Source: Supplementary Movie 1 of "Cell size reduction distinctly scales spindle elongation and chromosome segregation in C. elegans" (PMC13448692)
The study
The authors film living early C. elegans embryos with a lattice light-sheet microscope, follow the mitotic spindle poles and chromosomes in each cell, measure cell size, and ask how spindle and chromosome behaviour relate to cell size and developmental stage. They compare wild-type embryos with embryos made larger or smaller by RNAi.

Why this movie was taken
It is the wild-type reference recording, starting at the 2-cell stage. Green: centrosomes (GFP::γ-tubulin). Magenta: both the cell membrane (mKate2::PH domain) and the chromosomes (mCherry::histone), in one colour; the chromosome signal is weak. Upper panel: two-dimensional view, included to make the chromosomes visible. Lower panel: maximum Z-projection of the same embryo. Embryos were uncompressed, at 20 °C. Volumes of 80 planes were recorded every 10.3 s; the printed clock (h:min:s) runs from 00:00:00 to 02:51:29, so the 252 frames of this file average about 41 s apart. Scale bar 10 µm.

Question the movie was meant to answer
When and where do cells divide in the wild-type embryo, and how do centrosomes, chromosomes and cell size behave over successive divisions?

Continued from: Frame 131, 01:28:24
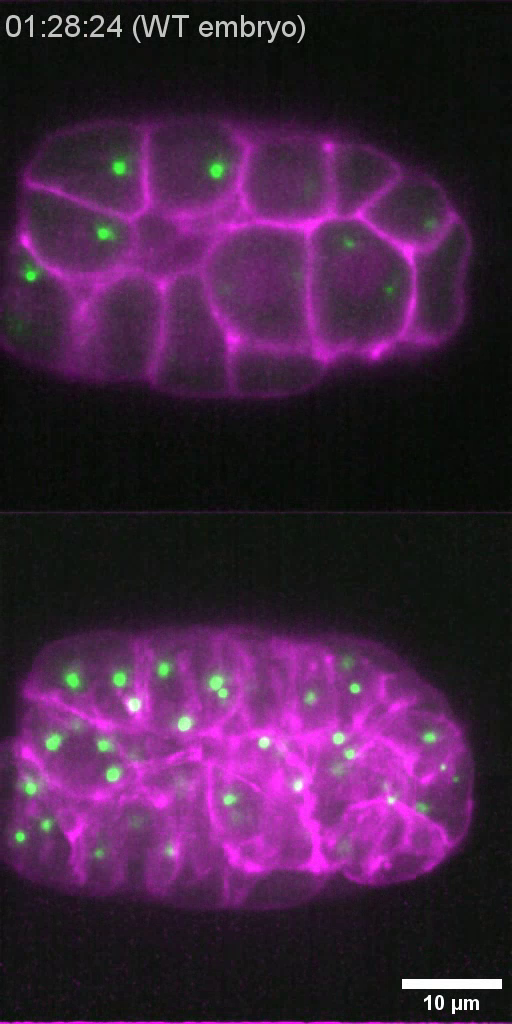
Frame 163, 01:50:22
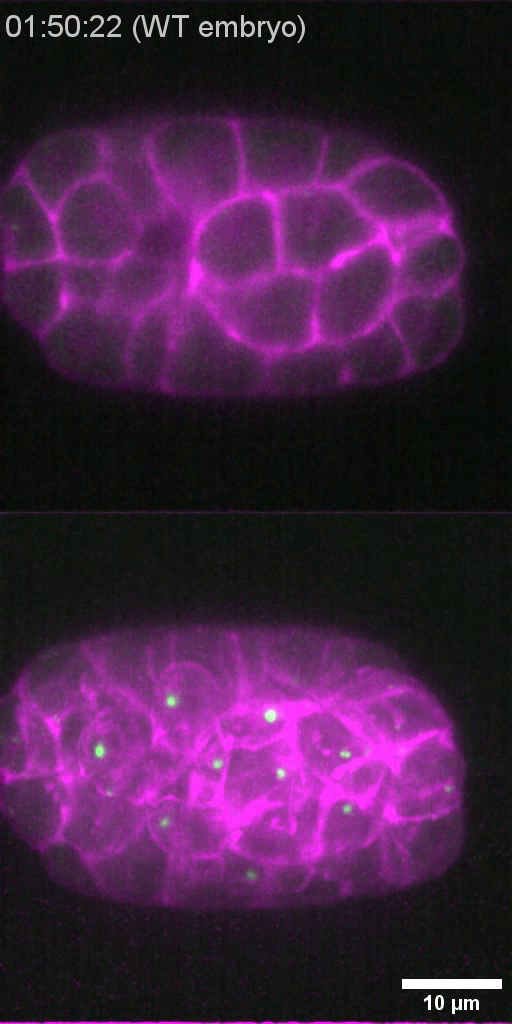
The E lineage completes internalization, then divides inside the embryo, while the AB lineage goes through anaphase and leaves mitosis. By 95:57 neighbouring cells lie beneath both Ea and Ep in the section, so Ep is now covered too. Both have rounded up with strong γ-tubulin poles. Ea divides first: its γ-tubulin fades after about 96 min, with histone beside the pole, and by 99:23 a smaller cell with an interphase nucleus lies in its place while Ep is still round with a large pole. Ep furrows by 102:49, and by 110:22 four E cells form an enclosed 2 × 2 block. That is roughly 45–50 min after E's anaphase, supporting the known rule that E cells delay division until they have ingressed. Known work has Ea and Ep divide left–right, so these daughters appearing together in one section may mean the embryo has rolled.

AB anaphase falls near 93 min, about 30 min after the last: in a dorsal cell the histone plate splits at 92:30–93:15, and an anterior cell furrows from 93 min and is partitioned by 96 min. Anterior poles fade from about 98 min. Other lineages then take their turn. A posterior spindle lengthens from about 5 to 10 µm by 103 min, perhaps in D. Ventral cells follow at about 104–109 min, at least two of their spindles lengthening from 6 to nearly 10 µm, some 30 min after MS's daughters and so probably in their descendants. Only scattered foci remain by 110 min.

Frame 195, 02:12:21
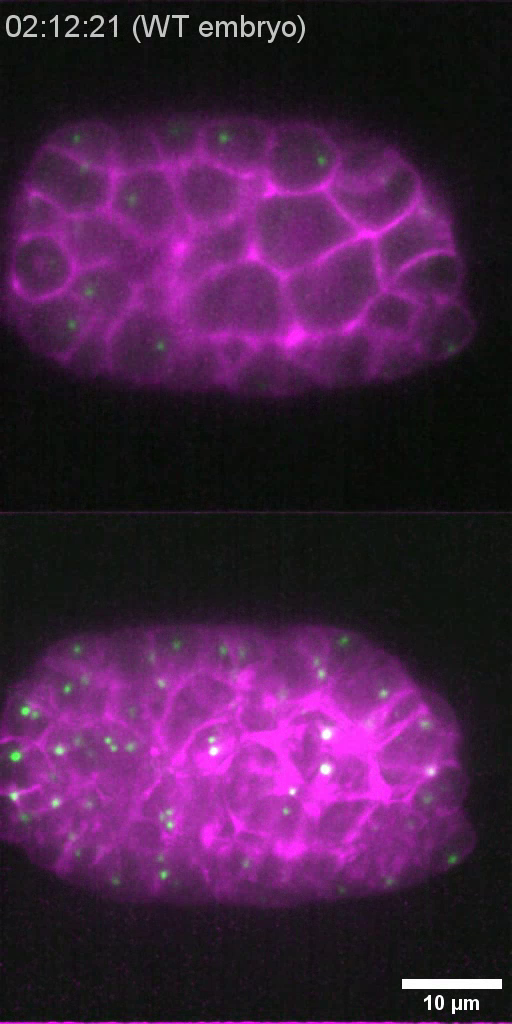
The AB lineage and many surrounding cells complete another cleavage cycle, while the four enclosed E cells stay undivided. Until about 118 min γ-tubulin remains as specks in most cells, with a few brighter foci posteriorly, so most cells are in interphase. Paired foci then appear across the embryo by 121:22 and mature into bright poles by 124:48. In one dorsal cell a histone plate sits between poles about 5 µm apart; the poles then jump to about 8 µm by 127:33, when two histone masses lie near them, indicating anaphase about 34 min after the previous AB one. By 132:21 they are 10 µm apart, in two separate daughters. Many AB poles are dimming by then, though anterior ones remain bright. New partitions and a notch at the posterior tip suggest that C or D descendants divide too.

The E cells keep large, undivided profiles without bright poles in section, consistent with their slower cycle. Their rounded block becomes angular, probably because dividing neighbours press on it, and its anterior-dorsal member shrinks in section, perhaps by shifting depth. Nearby, a close centrosome pair separates to about 3.5 µm, perhaps belonging to E or P4.

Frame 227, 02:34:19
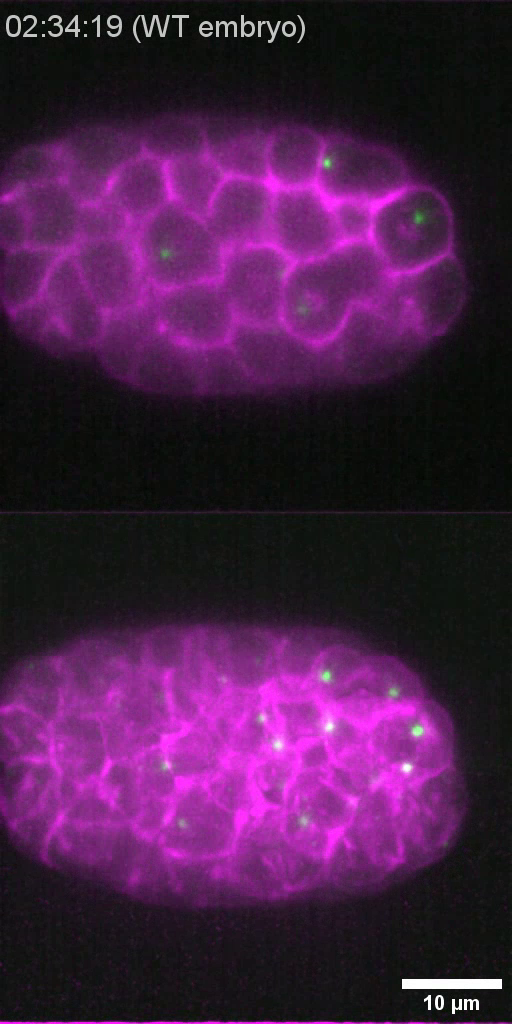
The four internal E cells divide again, while mitosis shifts from the anterior AB cells to the middle and then the posterior half. AB γ-tubulin largely fades by about 143 min. At 136–140 min a group of bright poles lies in mid-embryo, perhaps in MS descendants; bright poles then concentrate posteriorly, in keeping with the lineages' different clocks.

The anterior-dorsal E cell regains a large profile by 139:54, supporting the earlier depth-shift reading. Faint γ-tubulin pairs appear in three E cells by 143:20, then mature strongly, and a histone plate forms in each. The anterior-dorsal cell's poles move from about 4.5 to 6 µm by 146:46 and reach about 10 µm by 150:53, indicating anaphase as the cell elongates; that is longer than the roughly 8–9 µm seen in early-anaphase AB cells one wave before, as expected in a larger cell. The ventral neighbour follows closely. Both anterior cells give way to smaller profiles by 154:19, whereas the posterior-ventral cell keeps its plate until about 153 min and is only indenting, with histone beside a pole, so the posterior side lags. That is roughly 50–55 min after the previous E round. The posterior-dorsal cell shows no clear poles in section, so eight E cells cannot be confirmed.

A rounded posterior cell, perhaps a C or D descendant, keeps a bright pole and probably remains mitotic.

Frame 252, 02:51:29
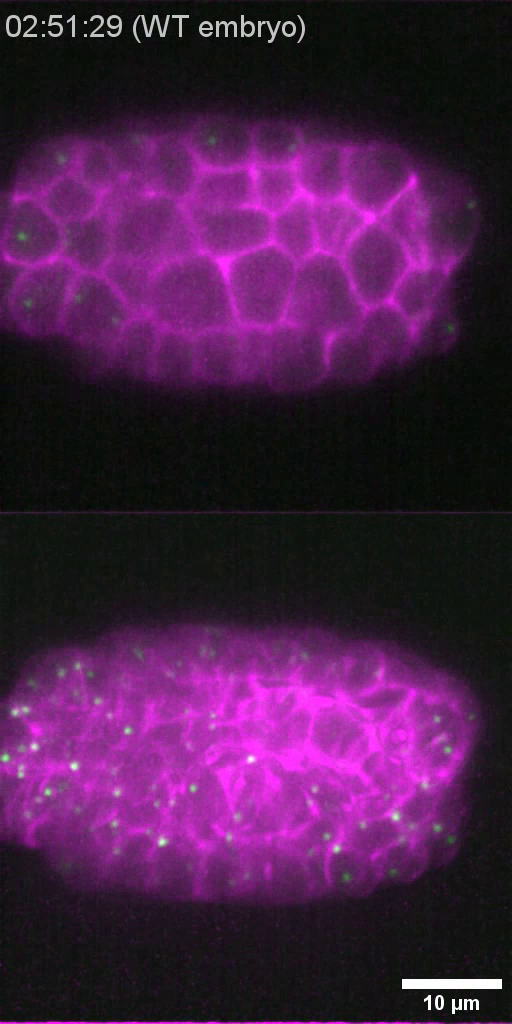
The AB lineage and its neighbours enter another broad division wave, while the internal E cells settle into interphase. The posterior-ventral E cell completes its division by 157 min, so at least three of the four E cells have divided. The large central cells, probably their daughters, then show no bright poles in section. The rounded posterior cell also divides: its poles move from about 4 to 6.5 µm apart by 157 min, and a smaller cell with one focus remains by 162 min.

Foci multiply from about 158 min, some 40 min after they did so in the previous wave, and total γ-tubulin signal is highest near 166 min. An elongating anterior cell's poles go from about 4.5 to 7.5 µm and its waist pinches by 166:40, so anaphase comes 38–39 min after that of the cell followed in the previous wave. A ventral cell's poles move from about 4 to 7 µm as it furrows, and two cells occupy its place by 169 min; its posterior neighbour follows. These short spindles fit smaller cells. Total γ-tubulin signal falls by about a third by the end, indicating that some cells are leaving mitosis, but the number of foci hardly drops, so the wave is unfinished.

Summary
The embryo cleaves without visible growth inside a space of nearly constant size, so each division makes smaller cells. Centrosomes gather γ-tubulin, build and orient a spindle, then shed γ-tubulin at mitotic exit. Lineage sets the timing. AB enters anaphase by about 7 min and P1 by about 9.5, giving four cells by 13.5 min. ABa and ABp follow at about 23.5 min, EMS at 27–29 and P2 at 32–34, giving eight cells by 36 min. Later AB anaphases come near 42, 63, 93, 127 and, in a wave still unfinished at the end, 165 min, so the interval between them lengthens steadily from about 16 to 38 min. MS, E and C divide at about 49, 50 and 53 min, and P3 at 61–64 min; MS's daughters follow at 74 and C's at 84 min. Ea and Ep become covered by neighbours by 96 min, consistent with gastrulation. They divide only then, at about 96–103 min, and at least three of their four daughters divide at 150–157 min. By the end the interior holds large, quiet cells, probably of the E lineage, surrounded by smaller ones.

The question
The movie answers this partly. Division order and place are clear to about 64 min (8:04, 10:07, 23:51, 29:21, 34:09, 43:46, 51:19); later identities, especially for MS, C, D and AB descendants, are increasingly inferred.

Late-anaphase pole separation falls from about 15–17 µm (AB, P1, ABp, EMS) to 9–13 µm by 49–66 min and about 7 µm in the last wave. The fall is not simply a matter of time: a large E cell's spindle still reaches about 10 µm at 151 min, longer than the AB spindle measured at a similar phase of anaphase at 128 min (8–9 µm). The largest γ-tubulin bodies shrink from about 2.6 µm across at 24 min to about 1.3 µm at the end, and a typical one to below 1 µm, though mitotic stage, depth and bleaching may contribute. These lengths are projections. Cell volumes were not measured, and the histone signal is too weak to follow chromosome behaviour systematically. In the paper's smaller ani-2(RNAi) embryo, P1 and EMS spindles end only about 1 µm shorter than here, but with one embryo of each kind this does not separate size from stage.

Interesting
1. Ea and Ep are among the largest cells at 88 min, yet they divide about 45–50 min after E, while smaller AB cells cycle in about 30 min. Cell fate probably outweighs size in setting their cycle. Earlier work found that cycle length follows cell volume in AB, MS, C and P cells but possibly not in E and D, and noted that the E daughters are the first cells with a gap phase (PMC4309120). I am confident of the delay, less so of the cause. Test: change E's fate or block its internalization, then measure volume and cycle length.

2. P2's centrosome stretches into a bar along the posterior cortex at 13:33, while those in the AB cells shrink to specks. Cortical pulling may help dismantle it. In the zygote, losing GPR-1/2 abolishes the expansion of the disassembling centrosome but slows loss of the posterior one by only about 27% (PMC5829501), so pulling may shape P2's centrosome more than it removes it. Confidence is moderate. Test: deplete GPR-1/2 after the first division, or cut astral microtubules by laser, and time γ-tubulin loss.

3. A compact bright body inside ABp from about 20 min stays distinct in one daughter lineage to about 70 min and takes no part in any spindle. It is probably the engulfed second polar body: AB cells normally take it up, and its histone label is known to last about 86 min after uptake (PMC11581207). Identity is still only moderately certain because it was lost from view among membranes. Test: track it continuously with separate histone and membrane colours, plus lysosome markers, and block engulfment.

